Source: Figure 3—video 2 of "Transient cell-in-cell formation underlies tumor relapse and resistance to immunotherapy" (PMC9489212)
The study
The authors ask how tumour cells survive attack by T cells and immunotherapy, using mouse tumour models, patient samples, and cultures of tumour cell lines with reactive T cells.

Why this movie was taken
It follows a human tumour line in culture with T cells for days. HT29 colorectal adenocarcinoma cells are incubated with activated allogeneic T cells (from another human donor). Single panel: a greyscale transmitted-light image with red fluorescence overlaid. The paper does not state the red label for this movie; elsewhere it marks tumour-cell nuclei with H2B-tdTomato, so red probably marks the tumour cells. No label identifies the smaller uncoloured cells; they are presumably the T cells. The white circle was added by the authors to mark a region to follow. The printed clock runs from 0d 0h 0m to 2d 14h 27m; the frame interval is not stated, and many frames are repeats. Scale bar 100 µm.

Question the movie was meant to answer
What happens over time to the tumour cells, singly and in relation to their neighbours, while they are kept with activated T cells?

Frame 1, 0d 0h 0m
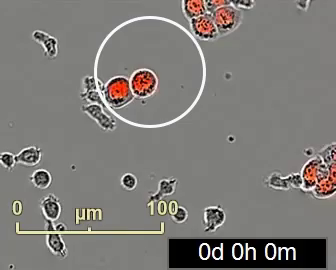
Two human cell populations share this dish: HT29 colorectal carcinoma cells, probably carrying H2B-tdTomato in their nuclei, and smaller unlabelled cells, presumably activated T cells from another donor. HT29 cells are epithelial and normally adhere to one another in tight islands. Allogeneic T cells can recognise the foreign HLA molecules on them; in other systems, a T cell that engages its target forms a synapse, delivers perforin and granzymes, and triggers apoptosis over minutes to hours. The experiment asks which tumour cells withstand this for days, and whether contact with neighbouring tumour cells matters.

At the start the tumour cells look intact, with strong label and smooth, unblebbed outlines. The followed pair are roughly 20 µm across, rounded and pressed together but still two separate cells, one with a bright refractile rim that suggests it is barely spread, perhaps because it is recently plated or preparing to divide. Other tumour cells already sit in small clusters. Many presumed T cells are elongated or tailed, the polarised shape of activated, crawling lymphocytes, and a few lie against or beside one cell of the pair, while another abuts a cluster. That proximity makes attack possible, but a single frame cannot distinguish a killing synapse from passing contact.

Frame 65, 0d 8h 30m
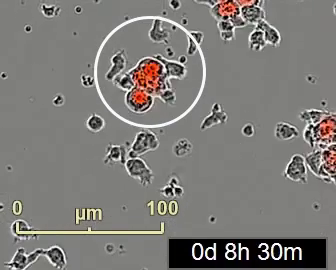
The followed pair divides, and its daughters bundle into one compact body that survives T-cell contact past eight hours and then starts to loosen. At 30m both cells are rounded, with dense, irregular label. By 1h four smaller cells, roughly 16 µm across against 19 µm before, lie in a chain with a label in each, as two nearly simultaneous mitoses would leave them, although no clean metaphase plate was caught. By 2h they share a single smooth outline, as expected when cadherin adhesion and actomyosin tension draw epithelial cells together.

From 3h to 6h the arrangement looks nested: a rounded labelled body is capped by a curved one, with further label below. In other tumour cells a crescent-shaped outer nucleus marks one cell inside another (PMC7563411), and cells can enter a neighbour during or just after mitosis (PMC5505699). That makes a cell-in-cell state plausible here, though tight stacking could look similar in a flat projection.

Presumed T cells touch the group, leave and return. At 8h 30m several press on its sides while one rounded cell bulges out. The label shows no obvious fragmentation, so contact has not yet caused visible death.

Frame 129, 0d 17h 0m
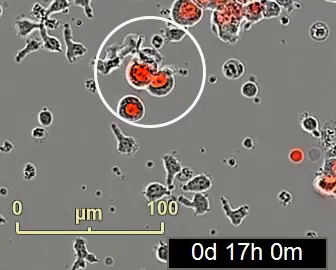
The compact tumour group opens into three rounded, label-positive HT29 bodies by 9h30m, so adhesion here is reversible and these have survived 17 hours with T cells. Four daughters went in and only three bodies come out, with no cell seen leaving or dying. The middle body is the largest, and its label covers about 1.6 to 1.8 times the area of either neighbour's. It probably carries the material of two nuclei. It could be a host with a sister cell still inside, or a cell left by failed cytokinesis or fusion; no inner membrane is resolved.

The three then rearrange repeatedly, forming a chain at 11h, a pair plus a lone cell at 12h30m, and a chain again at 14h to 15h30m. By 17h two press deeply together while the third sits apart. The two single cells could have been released from an enclosure or simply unstacked.

Presumed T cells, still polarised, keep contacting the trio, and at 17h several crowd one of the tight pair without visible blebbing or label loss. Elsewhere the outcome may differ: beside the neighbouring cluster, a small, smooth labelled sphere and a pale ghost lie near granular material, probably remains of a dying tumour cell, though no T-cell strike is seen.

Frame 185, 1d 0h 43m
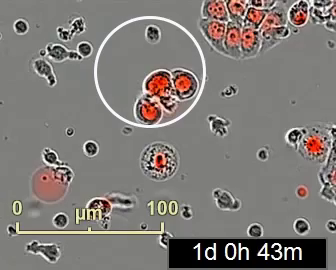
The three HT29 bodies outlast another eight hours of T-cell contact while keeping weak, changeable adhesions. They shift from a chain at 18h to a triangle by 19h30m, string out again by 23h, then fold around a presumed T cell. Polarised lymphocytes crowd them most at 20h30m, yet all three keep compact label and smooth outlines, so contact has not become visible killing. The largest remains one rounded body whose label, with several dark, nucleolus-like spots, still covers about 1.6 times the area of its neighbours', so it may still hold two nuclei, although no inner border shows.

The neighbouring island flattens into a sheet with distinct borders and one labelled nucleus per cell, showing that epithelial spreading continues and supporting a nuclear label. At the island across from the trio, tumour cells are already dying: a pale balloon with one bright, condensed label sits on its edge at 22h30m, and a granular cell with condensed label by 1d 0h.

Between 1d 0h and 0h 43m, a swollen sphere with faint, diffuse label appears near the trio with a presumed T cell against it, probably a lysed tumour cell; a granular cell with condensed label may be dying. Both probably drifted in, since the T-cell rosette vanishes too and many lymphocytes now look rounder, perhaps after the culture was disturbed. Their deaths were not seen.

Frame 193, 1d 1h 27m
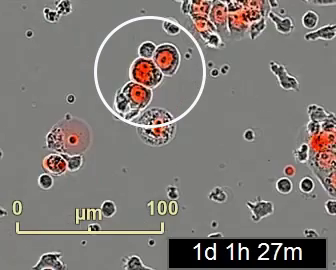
Presumed T cells re-engage the tumour cells within 44 minutes, and many regain elongated or ruffled shapes, so the earlier rounding was temporary and fits a passing disturbance. By 57m one sits on the largest followed cell and others press on the lower one. The trio then swings from its folded triangle back into a chain, with a rounded lymphocyte in the notch between the upper two and others along the lower cell's outer side. All three tumour cells keep smooth rims and compact nuclear label, so renewed contact has not visibly killed them.

The neighbouring island fares less clearly: an edge cell has a thin, spread margin at 57m, then the border looks ragged with lymphocytes against it. This could be early injury or just retraction.

The swollen sphere keeps faint diffuse label around a small bright spot, probably a shrunken nucleus. Its membrane therefore still holds protein, so "ballooned and dying" fits better than my earlier "lysed". The granular cell's label grows more irregular, consistent with continuing degeneration.

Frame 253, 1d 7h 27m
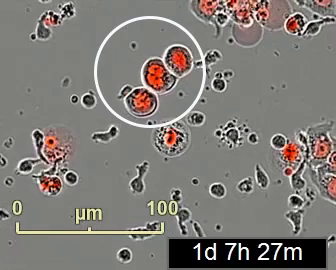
The three followed HT29 cells weather another burst of T-cell contact, while tumour cells in the neighbouring island begin to balloon. Presumed T cells crowd the trio at 2h57m and 3h57m, when the largest cell's rim looks rough, but its outline is smooth again by 5h27m. A gap holding thin processes separates it from the lower cell, then closes by 6h57m. Its label now looks divided into several lobes, so a multilobed nucleus, several nuclei or an enclosed cell all remain possible.

At the island's margin, one faintly labelled sphere appears between 3h57m and 5h27m and a second is clear by 6h57m. They resemble the earlier swollen cell and suggest membrane damage with water entry, as in lytic death, though no strike is visible. Lymphocytes keep probing that earlier cell as its diffuse label dims and turns granular, fitting slow protein leakage. The granular cell's label has condensed into an irregular bar, probably dying chromatin, with stalled mitosis less likely. An unlabelled cell ringed by blebs, presumably a T cell, appears to be dying too.

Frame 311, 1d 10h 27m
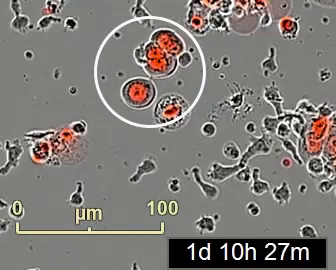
The uppermost followed HT29 cell probably divides under T-cell contact, so the tumour cells here are cycling as well as surviving. At 7h27m it is a single rounded cell, its label ragged after growing by about half in area since the first day. By 7h57m two labelled bodies sit side by side in its place with scalloped margins, as daughter cells ending cytokinesis would look, though no clean metaphase plate was caught. The pair then presses against the largest cell with lymphocytes clinging to it, and by 10h27m both labels lie under one rim. The lower cell sheds its lymphocytes and ends separate, smooth and round, so adhesion cannot be the whole explanation for survival. The largest cell's label is cut by a sharp dark line into two similar lobes, as two nuclei would appear; enclosure, fusion and failed cytokinesis all remain possible.

At the second island, across from the trio, lymphocytes gather from scattered contacts into a dense, interlinked crowd by 10h27m. The spread tumour margin is replaced by compact labelled bodies, suggesting retraction or injury. The first island's balloons persist but lose label, fitting leakage, and an edge cell's label shrinks. The blebbing unlabelled cell scatters into radiating, beaded debris, supporting apoptotic disassembly.

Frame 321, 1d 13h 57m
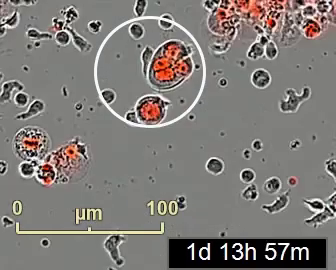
The followed tumour cells gather under one common outline while the neighbouring island breaks down. At 10h57m the two bodies made by the uppermost cell stand clearly apart, each rounded with its own label, beside the largest cell and the lower one, so the group holds four bodies. By 13h57m the two upper bodies and the largest cell, with its still-divided label, lie inside one smooth, egg-shaped rim. Because the three were distinct just before, and bright borders still run between their labels, tight cadherin- and actomyosin-driven packing explains this rim best. Enclosure isn't excluded, but a notch stays open on one side, and the three hours between these images hide how the cells came together.

One presumed T cell lies flat along the outer rim without visible damage beneath it. Packing would probably reduce the membrane T cells can reach. The lower cell stays outside, contacted by a lymphocyte and bearing a small pointed projection, yet its label persists.

The first island now shows blebs, collapsed balloons and scattered label, fitting advancing death. The second has left view, so its fate is unknown.

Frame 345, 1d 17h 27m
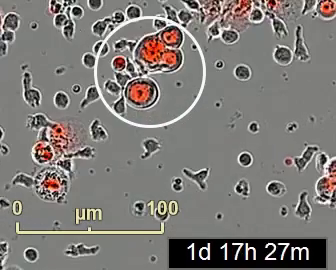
The followed tumour cells undo their tight packing while T cells are still present, so the shared rim is reversible. The egg-shaped outline lasts until about 14h27m, becomes lobed by 14h57m, and by 15h27m sharp borders separate three bodies. They stay joined, re-forming a compact cloverleaf by 17h27m. The same three bodies went in and came out, so relaxing junctional and actomyosin tension in a packed cluster explains this more simply than release of enclosed cells.

Presumed T cells crowd the group most around 15h57m and later pack the gap beside the lower cell. All the followed cells keep strong nuclear label and smooth rims, so survival doesn't require staying under one rim. The largest cell's label still looks lobed and speckled. The lower cell finishes rounded with a thick double contour and a single rounded label, so the contour is probably its own refractile edge.

A small, dense labelled sphere drifts in from outside, probably an apoptotic tumour remnant. The nearby granular cell, re-contacted by lymphocytes, and the ballooned cell beside it remain unrecovered.

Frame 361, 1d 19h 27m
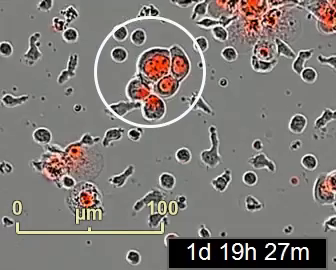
The lower HT29 cell probably divides while T cells remain in the dish, bringing the followed group to five labelled bodies. At 18h27m it is a sphere with one rounded nucleus, whose label has grown by about half in area since its own birth on the first day. By 18h57m that label has become an irregular, slanting clump and the nucleolus-like spot is gone, as when chromatin condenses. By 19h27m two bodies of similar size, each about 16 to 17 µm across and smaller than the original 20 to 21 µm, meet at a sharp cleft with label on both sides. This is the same one-to-two change within half an hour that the starting pair and the uppermost cell showed. No clean metaphase plate is seen, so release of an inner cell can't be fully excluded, but nothing in the single rounded nucleus suggested a passenger.

Presumed T cells disperse from the group; by the end most nearby are rounded and detached, with one elongated cell touching the new pair. All five bodies keep smooth rims and strong label. Elsewhere, the rounded cell beside the ballooned one loses its rim as its label scatters, and the first island's edge turns diffuse and granular, consistent with continuing death. The dense labelled sphere drifts past without joining.

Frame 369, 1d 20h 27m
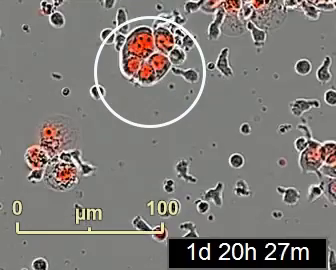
The five followed HT29 bodies compact again under T-cell contact. The lower pair loses its deep cleft by 19h57m and, by 20h27m, fits with the other three inside one smooth, ovoid contour. Bright borders still separate the five labels within it, so here the shared rim comes from side-by-side packing, probably through cadherin adhesion and actomyosin tension.

The lower pair's labels, irregular and pressed to the cleft an hour ago, become two rounded nuclei of similar size with nucleolus-like spots. Daughter nuclei re-entering interphase would look like this, which supports division. The upper-left body, formerly the largest cell, stands out with a label much broader than the other four and many dark spots, so it may still carry a double nuclear content.

Presumed T cells return and crowd the uppermost cell, one rounded lymphocyte lodging in the outer notch beside it, without visible blebbing or label loss. Lymphocytes also contact the deteriorating first island, whose balloons persist, and the granular and ballooned cells, which show no recovery.

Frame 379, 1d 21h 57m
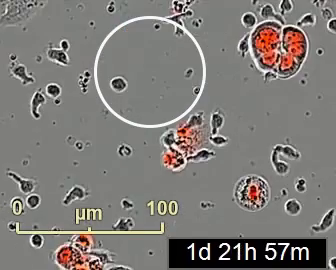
The five HT29 bodies hold together but rearrange from one ovoid into two lobes. By 20h57m their labelled nuclei ring a bright central junction with a notch at the top. By 21h27m that notch runs inward as a cleft, and by 21h57m it nearly divides the group into a two-nucleus lobe and a three-nucleus lobe. Adhesion within each lobe probably outlasts adhesion between them; the central bright spot could be a tiny lumen, but junctional refraction would look similar.

Polarised lymphocytes contact the group throughout, yet smooth rims and compact label show all five bodies survive. The empty marked region isn't cell loss: the group and the ballooned cell shift together by about 95 µm after 21h27m, so the plate or view moved.

The granular cell separates from the ballooned cell, its label still condensed, without recovering. Lymphocytes now crowd the ballooned cell, while its partner's label turns patchy. The first island has left view, so its fate is unknown.

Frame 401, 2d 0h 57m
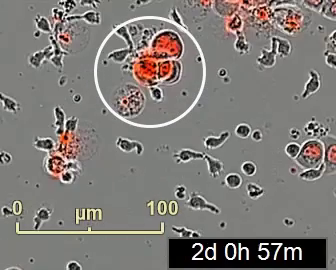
The largest HT29 body in the followed group loses its place and probably begins to die under T-cell contact. The five-label packing loosens into clear lobes by 1d 22h 27m, and polarised lymphocytes attach all round. By 23h27m the upper-left body's margin is granular and a gap opens at the group's centre. By 23h57m its bright, blurred label lies over the group's centre and lower cells, and at 2d 0h 57m lymphocytes and granular debris fill its old position while diffuse label surrounds the cell below. The group's total labelled area does not fall during this, so the body has been displaced over or under its neighbours rather than dissolved. Blurring and diffuse label would fit early membrane failure after sustained attack, although no killing contact is resolved and being out of focus would blur it too.

Two upper-right labels merge into one broad, rounded mass by 23h27m, through nuclear overlap, a shared cytoplasm or enclosure. That mass and the lower-right cell keep smooth rims; the lower-left label is now patchy, so its state is uncertain.

The speckled sphere beside them probably drifted in, since a similar one stood on the opposite side an hour earlier. The first island, back in view, is a frayed mass of balloons with scattered label.

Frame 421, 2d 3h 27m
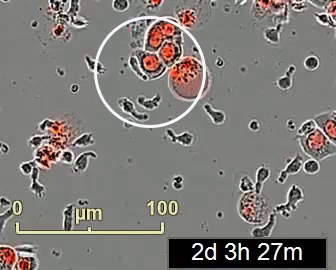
One HT29 cell in the followed group swells and dies while four neighbours stay intact. A pale crescent bulges from beneath the lower cells by 1h57m. By 2h57m it is a smooth balloon, and by 3h27m it lies at the group's edge, about 30 µm across, with clumped label on one side and diffuse label through the rest. Chromatin breakdown with nuclear protein leaking into swollen cytoplasm would explain this, while the plasma membrane still holds the protein in. In other tumour cells, repeated T-cell hits add up and damage from single hits can be repaired (PMC8410835), so many survived contacts followed by one death would fit, but no strike is visible here.

The four survivors each show a rounded nucleus with nucleolus-like spots, and the merged upper mass resolves into two nuclei, favouring overlap. They match the two daughters of the uppermost cell and the two of the lower cell, so the casualty is most likely the former largest body, the one with the doubled label. If it did hold an inner cell, that didn't save it. The survivors remain joined, though one elongated lymphocyte still lies along the lower-left cell.

The speckled sphere drifts away and gathers lymphocytes, confirming that it was separate. A small ghost with condensed label, first beside the group at 1h27m, is of unknown origin.

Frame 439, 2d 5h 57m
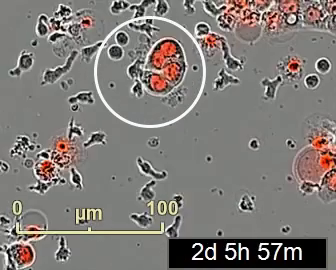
The four surviving HT29 cells shed their dying neighbour and tighten into one compact body again. The balloon is nearly free by 3h57m, lies clear of the group by 4h27m, and by 4h57m is tens of micrometres away with a small labelled body attached. Its anchorage was probably lost as the cell swelled and its adhesions failed. The balloon at the spread tumour cells across the dish at 5h57m may be the same one after drifting, though new swelling there is possible.

The survivors keep rounded nuclei with nucleolus-like spots and end inside a smooth ovoid rim, with one bright cleft still open on the side facing the lymphocytes. Losing a member therefore neither spreads visible death nor stops renewed compaction. Four side-by-side nuclei again favour tight packing over enclosure.

Presumed T cells press on the cleft side, and a granular fringe appears along the lower margin by 5h27m, perhaps a lymphocyte breaking up or adherent debris. Other lymphocytes still crowd the degenerating tumour remnants nearby. The group's absence from the circle at 4h27m is a shift of view.

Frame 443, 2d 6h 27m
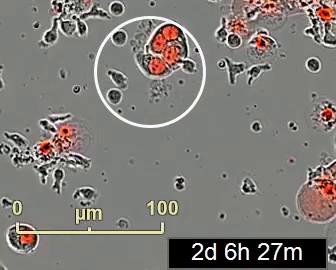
The four surviving HT29 cells stay joined and intact as presumed T cells leave one face of the group and one lymphocyte contacts the opposite side. The ovoid loosens slightly: the cleft persists, the lower cell bulges outward, and a sharp bright border separates it from its neighbour. Local junctional relaxation would explain this. All four nuclei stay rounded with nucleolus-like spots. The lower cell's speckled cytoplasm, on the side lymphocytes had pressed, might mean stress or vacuoles, but its rim is smooth.

The granular fringe now lies free below the group, so it was adherent debris or a lymphocyte remnant rather than a disintegrating part of a survivor.

Elsewhere, lymphocytes gather around the degenerating pair, where one cell's label has condensed further. A rounded tumour cell near it loses the balloon beside it, through rupture or detachment. The balloon by the spread cells lies lower, relative to fixed debris, with stronger diffuse label. If it is the same balloon, it remains loosely anchored and still retains leaked nuclear protein.

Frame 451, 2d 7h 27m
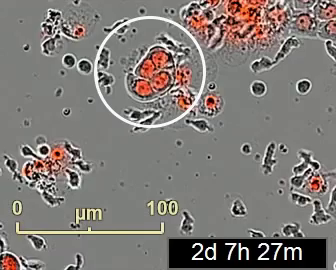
The four surviving HT29 cells stay compact and intact even as dying tumour cells come to lie beside them. By 6h57m the lower cell's bulge is drawn back under a smooth ovoid rim, so the loosening I described was brief. All four nuclei remain rounded with nucleolus-like spots, and the bright borders between them persist. The lower cell's speckled cytoplasm hasn't progressed to blebbing or swelling, which makes early death less likely.

By 7h27m two degenerating bodies, one with mottled label and one with condensed label, press on the group's outer face amid faint ghost outlines and lymphocytes. They resemble the pair seen beyond it an hour earlier and probably drifted or were pulled in, beyond the shift of view. Damage in them doesn't visibly pass to the survivors.

Presumed T cells first probe the free granular debris, then surround the group. Others form a rosette around the older dying pair, whose label now lies in several pieces, consistent with further breakdown. The large balloon beside the spread cells is gone by 6h57m, through rupture or detachment.

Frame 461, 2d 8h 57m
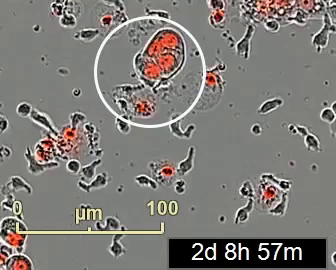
The four surviving HT29 cells draw into an even tighter body while the dying tumour cells around them fail to hold on. By 2d 7h 57m most presumed T cells have left the group's surface, and the degenerating bodies that had pressed on it lie apart, so that contact was loose and passing. By 8h 57m the ovoid is smoother and longer, and the bright borders between cells have faded. Stronger cadherin and actomyosin compaction would bring the cells into this overlap, although focus could also blur the borders. Four labelled nuclei with nucleolus-like spots remain, arguing against fusion into one nucleus or loss of a member.

One nearby corpse is a pale, swollen envelope with label confined to a condensed nucleus, as expected after lytic leakage. Another, with mottled label, appears on the lower-left side by 8h 27m and then lies beneath the group, with a lymphocyte close by. A ragged fragment touches the lower cell, possibly debris or a lymphocyte process, without visible blebbing there. Lymphocytes still surround isolated remnants, so T-cell contact alone doesn't distinguish living targets from dead ones.

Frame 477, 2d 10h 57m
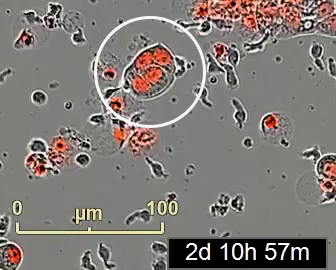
The four surviving HT29 cells remain one intact, compact body while a string of dead tumour cells shifts around its base. The bright borders between cells are clear again by 10h57m, so their earlier fading was focus or a brief tightening. All four nuclei stay rounded with nucleolus-like spots, and the outer rim is smooth and unblebbed.

Degenerating bodies and lymphocytes press on the group's lower-left face at 9h27m and crowd beneath it at 10h27m, but by 10h57m most have pulled away. Crawling lymphocytes and sticky debris may drag them, along with drift. Several share one form: a pale, swollen envelope with a small, dense labelled nucleus at its edge. This fits lytic death, with chromatin condensed and most cytoplasmic protein lost through a leaky membrane.

One presumed T cell touches the group's right flank and another its lower-left end, without visible damage. Whether tight packing protects these cells, or they are intrinsically harder to kill, remains open.

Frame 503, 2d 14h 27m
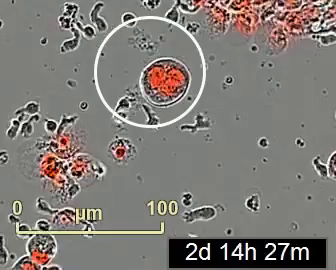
The surviving HT29 cells end the movie as one smooth, round body about 34 µm across, intact after more than two and a half days with T cells. Four nuclei stay distinct until 11h57m. The nuclei then begin to overlap, and a broad, speckled labelled body fills one lobe at 12h57m. At 13h27m a labelled sphere with a bright, thick rim lies centred on a wider labelled body, the most nested view since the first hours; its out-of-focus halo means it could sit on top of its neighbours rather than inside one. By 13h57m the group is lumpy again with a crescent border, and by 14h27m a continuous rim surrounds overlapping labels with no clear borders.

I can no longer count four nuclei, but no cell is seen leaving or fragmenting. The outline covers about the same area as at 10h57m while it turns from oval to round, so cells are shifting over one another within it. Stacking in depth under actomyosin tension, or one cell enclosing others, would explain this; enclosure would probably hide inner membranes from T cells.

Presumed T cells mostly leave the body, and two end beside it without visible damage. Nearby corpses collect into a granular cluster with lymphocytes. The spread island's margin turns ragged with diffuse label by the last frame, probably continuing injury, so survival is local rather than culture-wide.

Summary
HT29 tumour cells and presumed allogeneic T cells coexist for 2d 14h, with repeated contact, division, local survival and death elsewhere. A pair at 0h becomes four cells by 1h, probably through two mitoses, and one compact, nested-looking body by 2h to 3h. It opens into three bodies by 9h30m; the largest carries about 1.6 to 1.8 times the labelled area of each neighbour. The upper cell probably divides by 1d 7h57m and the lower by 1d 19h27m, making five bodies. The group packs under one rim at 1d 13h57m, separates by 1d 15h27m, and packs again at 1d 20h27m. The largest body is displaced from 1d 23h27m, and one member, most likely that body, balloons and is shed between 2d 1h57m and 4h57m. Four survivors re-form an ovoid by 2d 5h57m and end as a smooth, round body.

Cadherin adhesion and actomyosin tension probably drive this cycle, perhaps with transient enclosure. Meanwhile tumour cells at nearby islands die: a balloon appears at one by 22h30m and more at the other from 1d 4h27m to 7h27m, and by the end the latter is a ragged, diffusely labelled mass. Swelling with label loss fits lytic death, but no T-cell strike was resolved.

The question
The movie answers this partly. Tumour cells of the followed group divide, pull together under one smooth rim, come apart alive, and pull together again, while many others die. The 0h to 9h30m, 1d 13h57m to 15h27m and 2d 5h57m to 14h27m frames show this best. The strongest hint of one cell inside another is the rounded body capped by a curved label at 3h to 6h, followed by four cells becoming three with one doubled label. Failed cytokinesis, fusion or stacking could also explain it, and side-by-side nuclei at 1d 20h27m and 2d 5h57m show that tight packing can make the same rim. The study's B16 movie uses two nuclear labels and shows both inside one rounded body, which this single-label movie cannot. Protection isn't established: separate cells survived for hours, one group member died, and this movie has no T-cell-free comparison or membrane label.

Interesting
1. One dying cell is shed while its four neighbours stay intact and re-compact (2d 1h57m to 5h57m). By count it is most likely the body with the doubled label, the best candidate for holding a partner. I am confident of the shedding, but not of an active extrusion or of what the body held. Membrane and calcium reporters, with myosin inhibition, would test it.

2. Packing repeatedly follows division: four cells bundle within about an hour of the first mitoses, and the group re-packs within an hour of the last. In other epithelial cells, mitosis can drive one cell into another (PMC5505699). The order is clear here, but the cause is a guess. Two differently labelled, membrane-marked HT29 populations imaged in depth, with and without a block before mitosis, would separate enclosure, stacking and fusion.

3. Presumed T cells keep crowding tumour remnants for many hours, as around the ballooned cell from 1d 0h43m to the end. Corpses could act as decoys, reducing attack on living cells. The contact is clear, but its cost is a guess. Tracking labelled T cells with calcium and tumour-death reporters, with corpses added or removed, would test it.

